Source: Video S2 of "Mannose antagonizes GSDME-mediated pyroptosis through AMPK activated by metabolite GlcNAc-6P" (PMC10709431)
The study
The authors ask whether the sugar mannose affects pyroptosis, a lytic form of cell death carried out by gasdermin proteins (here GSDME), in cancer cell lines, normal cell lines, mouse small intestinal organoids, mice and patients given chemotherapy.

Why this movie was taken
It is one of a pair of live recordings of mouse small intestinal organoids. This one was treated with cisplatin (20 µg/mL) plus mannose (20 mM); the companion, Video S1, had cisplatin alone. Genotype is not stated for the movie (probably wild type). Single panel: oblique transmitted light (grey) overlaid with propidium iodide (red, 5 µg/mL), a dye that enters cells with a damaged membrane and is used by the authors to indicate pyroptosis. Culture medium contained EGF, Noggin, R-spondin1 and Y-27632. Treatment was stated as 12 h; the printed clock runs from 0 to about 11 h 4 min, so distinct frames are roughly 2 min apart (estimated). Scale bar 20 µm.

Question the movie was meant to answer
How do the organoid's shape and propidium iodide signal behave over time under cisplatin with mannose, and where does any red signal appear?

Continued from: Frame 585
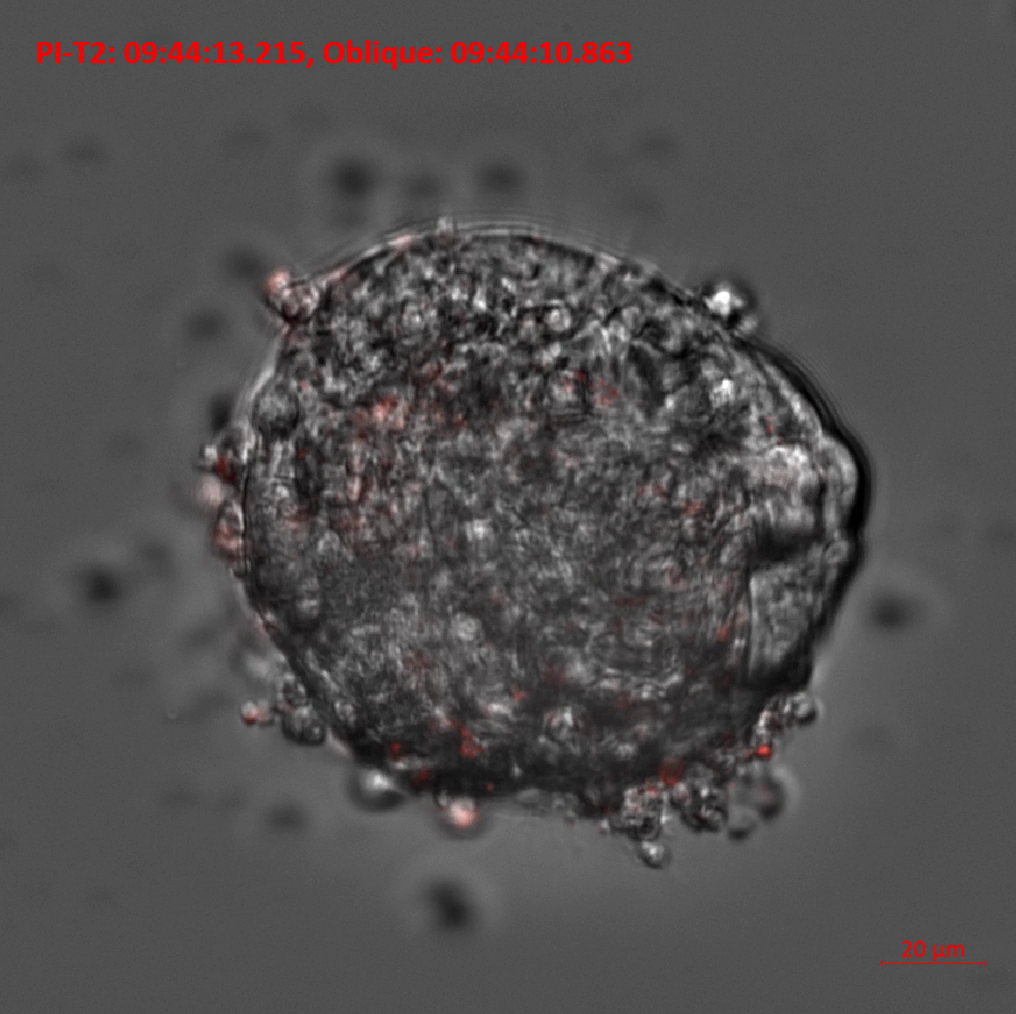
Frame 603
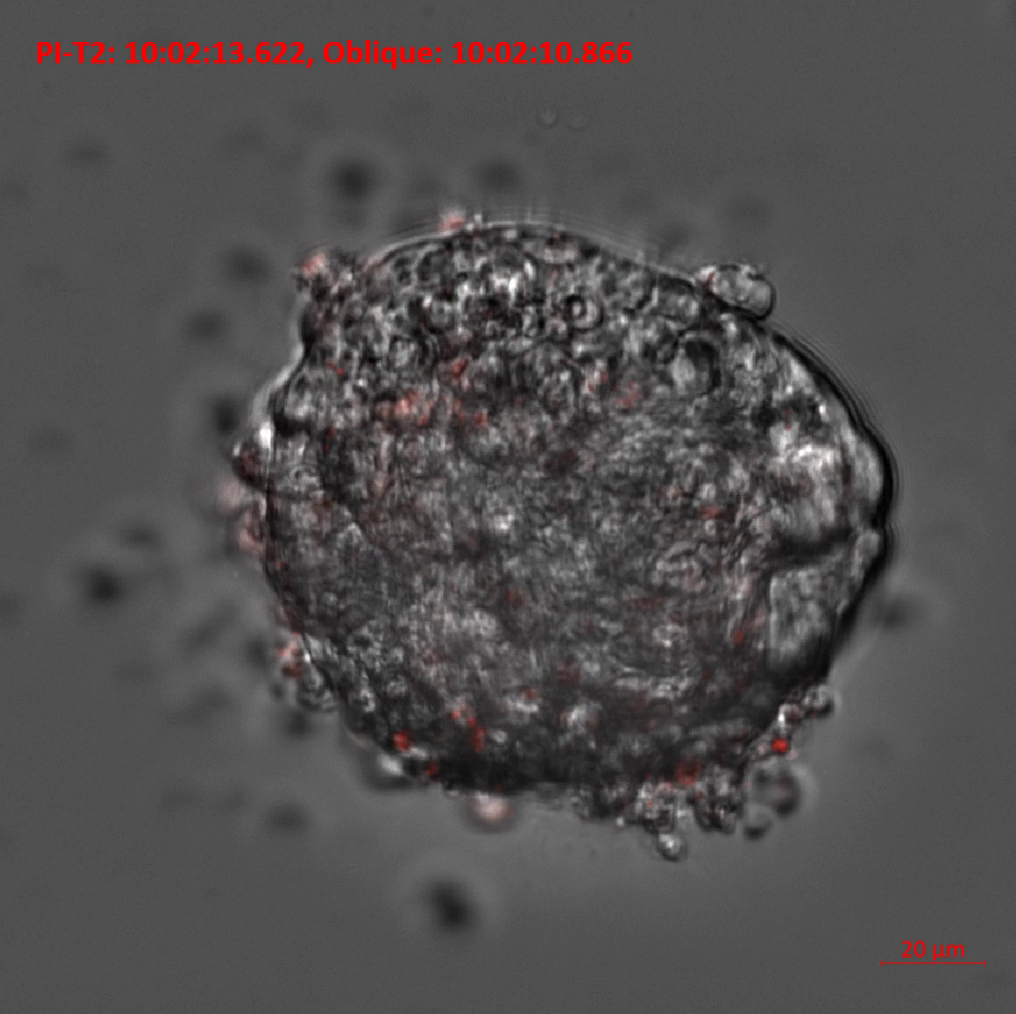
The epithelium is still releasing sealed bodies, and the newest ones change shape quickly without taking up propidium iodide. On the margin between the former cleft and the lobe, my single extruded sphere at 9:44 resolves by about 9:50 into several spheres. Between roughly 9:52 and 10:00 these give way to one two-lobed body about 12 µm long, lying against the surface. Apoptotic fragments may be packing or coalescing, or a whole cell may be emerging beneath its own blebs; rotation bringing it into focus contributes. Only a small stained speck sits at its edge.

In the wall just inside, a smooth dark-rimmed body becomes distinct by 10:02, perhaps a vacuole or rounding cell. The outline sags slightly beside the extruded body and steps inward near the former cleft, consistent with local cell loss, though the turning organoid could reveal this contour.

Propidium iodide marks a shed cluster on the lower wall opposite the lobe more clearly, but inner-edge patches do not spread. Organoid size holds.

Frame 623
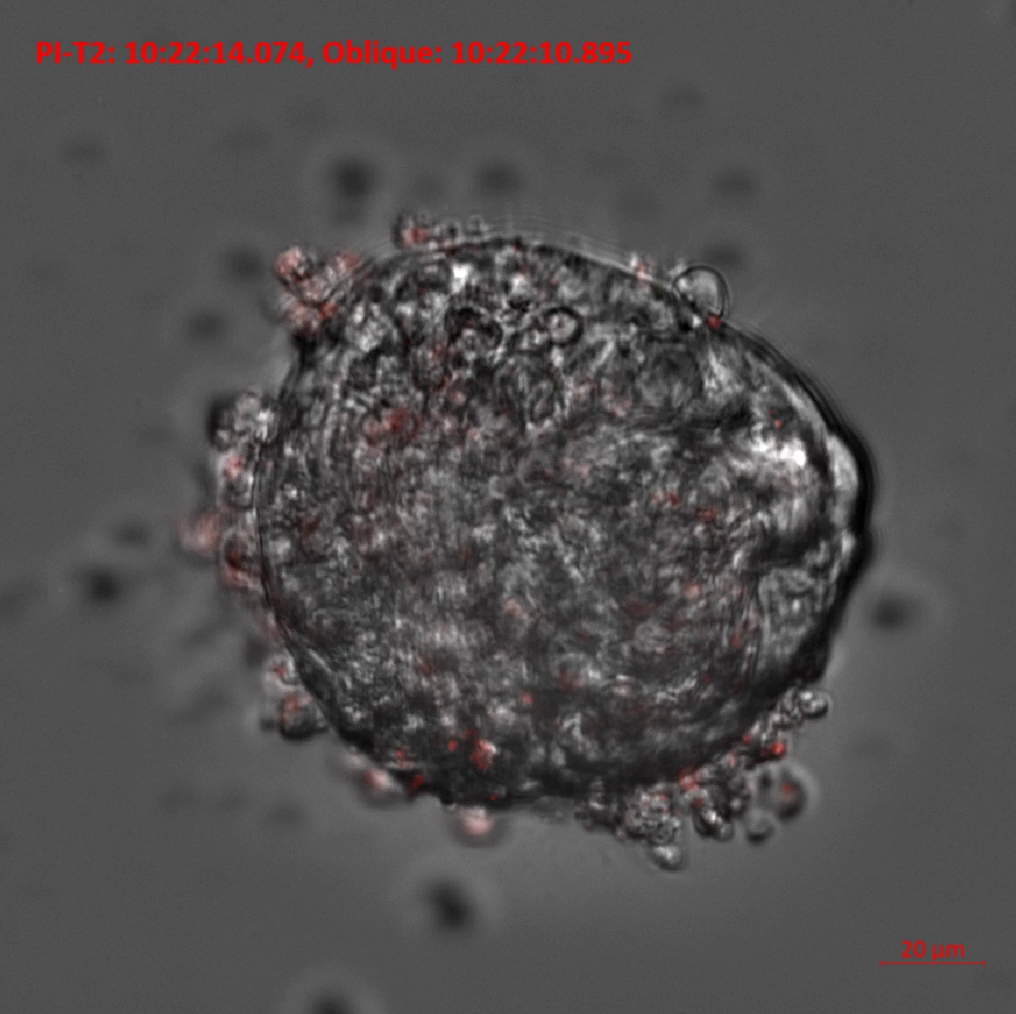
The epithelium is still handing damaged cells and fragments to its surface, where their membranes then fail, while the layer itself stays closed. Between the former cleft and the lobe, the two-lobed body rounds into one smooth, clear sphere about 10 µm across by 10:16. Propidium iodide marks a compact spot at its base from about 10:12, brighter by 10:16, but leaves most of the sphere unstained. A swelling bleb attached to a dying cell or nuclear fragment would look like this. Secondary necrosis is likely, but such ballooning is also compatible with GSDME pores, at this single site.

Near the former cleft, stained bodies stand out as a cluster about 15 µm wide, and more line the wall opposite the lobe. New shedding and rotation into focus probably both contribute. The inward step there smooths out and the dark-rimmed wall body loses its outline by 10:12, weakening my reading of local cell loss. Inner-edge patches do not spread, and organoid size holds.

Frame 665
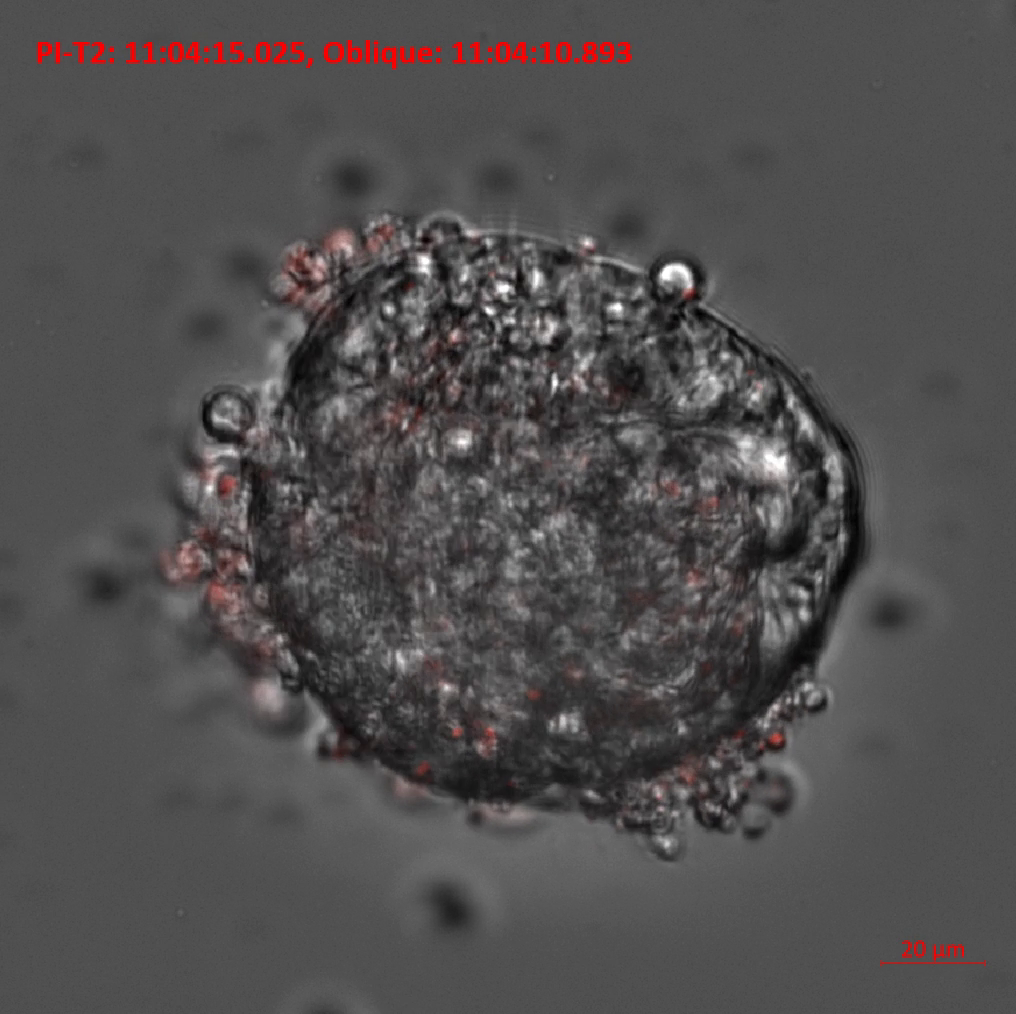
The organoid ends the recording as a closed epithelium about 110 µm wide, still shedding cells and fragments without collapsing. Between the former cleft and the lobe, the clear sphere stays about 10 µm across for over 40 minutes. Its propidium iodide spot remains attached, shifting around the sphere's edge, but the dye never fills the rest. A sealed or DNA-poor bleb tethered to a dead fragment fits this better than a cell bursting through, and it weakens my suggestion of gasdermin-driven ballooning there.

On the upper wall opposite the lobe, another dye-negative sphere of about 10 µm stands out from about 10:26 and persists, either newly extruded or turned into focus. Below it, shed clusters show more dye, partly because they look sharper. Over this interval the dye rises at the surface while the signal inside the outline stays level.

Under cisplatin with mannose, the brightest late rupture is therefore in shed material, but not all of it: since the first hour, total dye has grown about threefold, and roughly half of that gain lies within the organoid's outline as small foci and haze. One focal plane cannot say whether these are dead cells of the wall, luminal debris or bodies above and below it. Attributing the lack of collapse to mannose rests on comparison with cisplatin alone, and propidium iodide alone cannot separate pyroptosis from secondary necrosis.

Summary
The organoid is a closed intestinal epithelium around a lumen. Cisplatin damages DNA, and caspase-3 can then dismantle cells by apoptosis or, where GSDME is present, cut it to open membrane pores. At 0 h the outer border is smooth and propidium iodide is sparse, mostly in attached debris. Through 3:42 the wall notches and blebs, and a few stained foci appear at one damaged margin. From about 4:20 rounded bodies accumulate in the wall, probably apoptotic fragments, vacuoles or rounding cells, while small stained foci open inside the lower wall. From about 5:16 shed spheres become permeable, some after a dye-negative period, and between 6:42 and 8:34 the wall opposite the lobe releases more bodies, mostly sealed at first. By 11:04 stained clusters line that flank and one end. The organoid stays closed, its projected area falling by less than about a tenth. It therefore loses material piecemeal, without collapse or a wave of lysis.

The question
The movie answers the descriptive question fairly clearly. Under cisplatin with mannose, the organoid changes its contour and sheds material but keeps its overall form (0:00, 3:42, 6:42, 8:34, 11:04). Propidium iodide rises gradually, about threefold in all. The brightest sites are the damaged margin and debris, then shed bodies (6:42) and surface clusters (11:04), but roughly half of the gain lies within the outline as small foci and haze, levelling off after about 9:40. In the cisplatin-only companion, total dye is no higher until about 7:12 on its brightfield clock; then it climbs steeply, the wall breaks open between about 8:24 and 8:36, and by 11:04 dye is about three times that seen here. The contrast is thus in late, collective breakdown, not in whether cells die. One organoid per condition, in one focal plane, possibly recorded under different settings, cannot show that mannose caused it; that needs untreated and mannose-only controls and replicates. Dye entry alone cannot separate GSDME pores from secondary necrosis, and in HeLa cells secondary necrosis after cisplatin did not require GSDME (PMC12697764).

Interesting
First, some bodies are released sealed and stain later; the sphere on the lobe excludes dye until 6:32 and gains a compact stained patch by 6:34. This suggests secondary rupture after apoptosis (moderately sure, since focus shifts intervene). Annexin V and a caspase-3 reporter with propidium iodide, in wild-type and Gsdme-knockout organoids, would test it.

Second, cells or fragments leave across the outer surface, normally the basal side, whereas intestinal cells usually shed into the lumen. Spheres also coat the outside of the cisplatin-only organoid, so this is not particular to mannose. ROCK inhibition might redirect extrusion, because actomyosin contraction helps drive apical extrusion in other epithelia. The outward release is clear, the cause a guess, and polarity was not labelled. Removing Y-27632 and staining ZO-1 and laminin would test it.

Third, shedding is regional: the wall opposite the lobe breaks up while much of the lobe's margin stays smooth. Cycling cells may be more sensitive there, or initial damage or attachment may differ (low confidence). EdU, Lgr5 and lysozyme maps with cleaved caspase-3, imaged in three dimensions, would distinguish these.

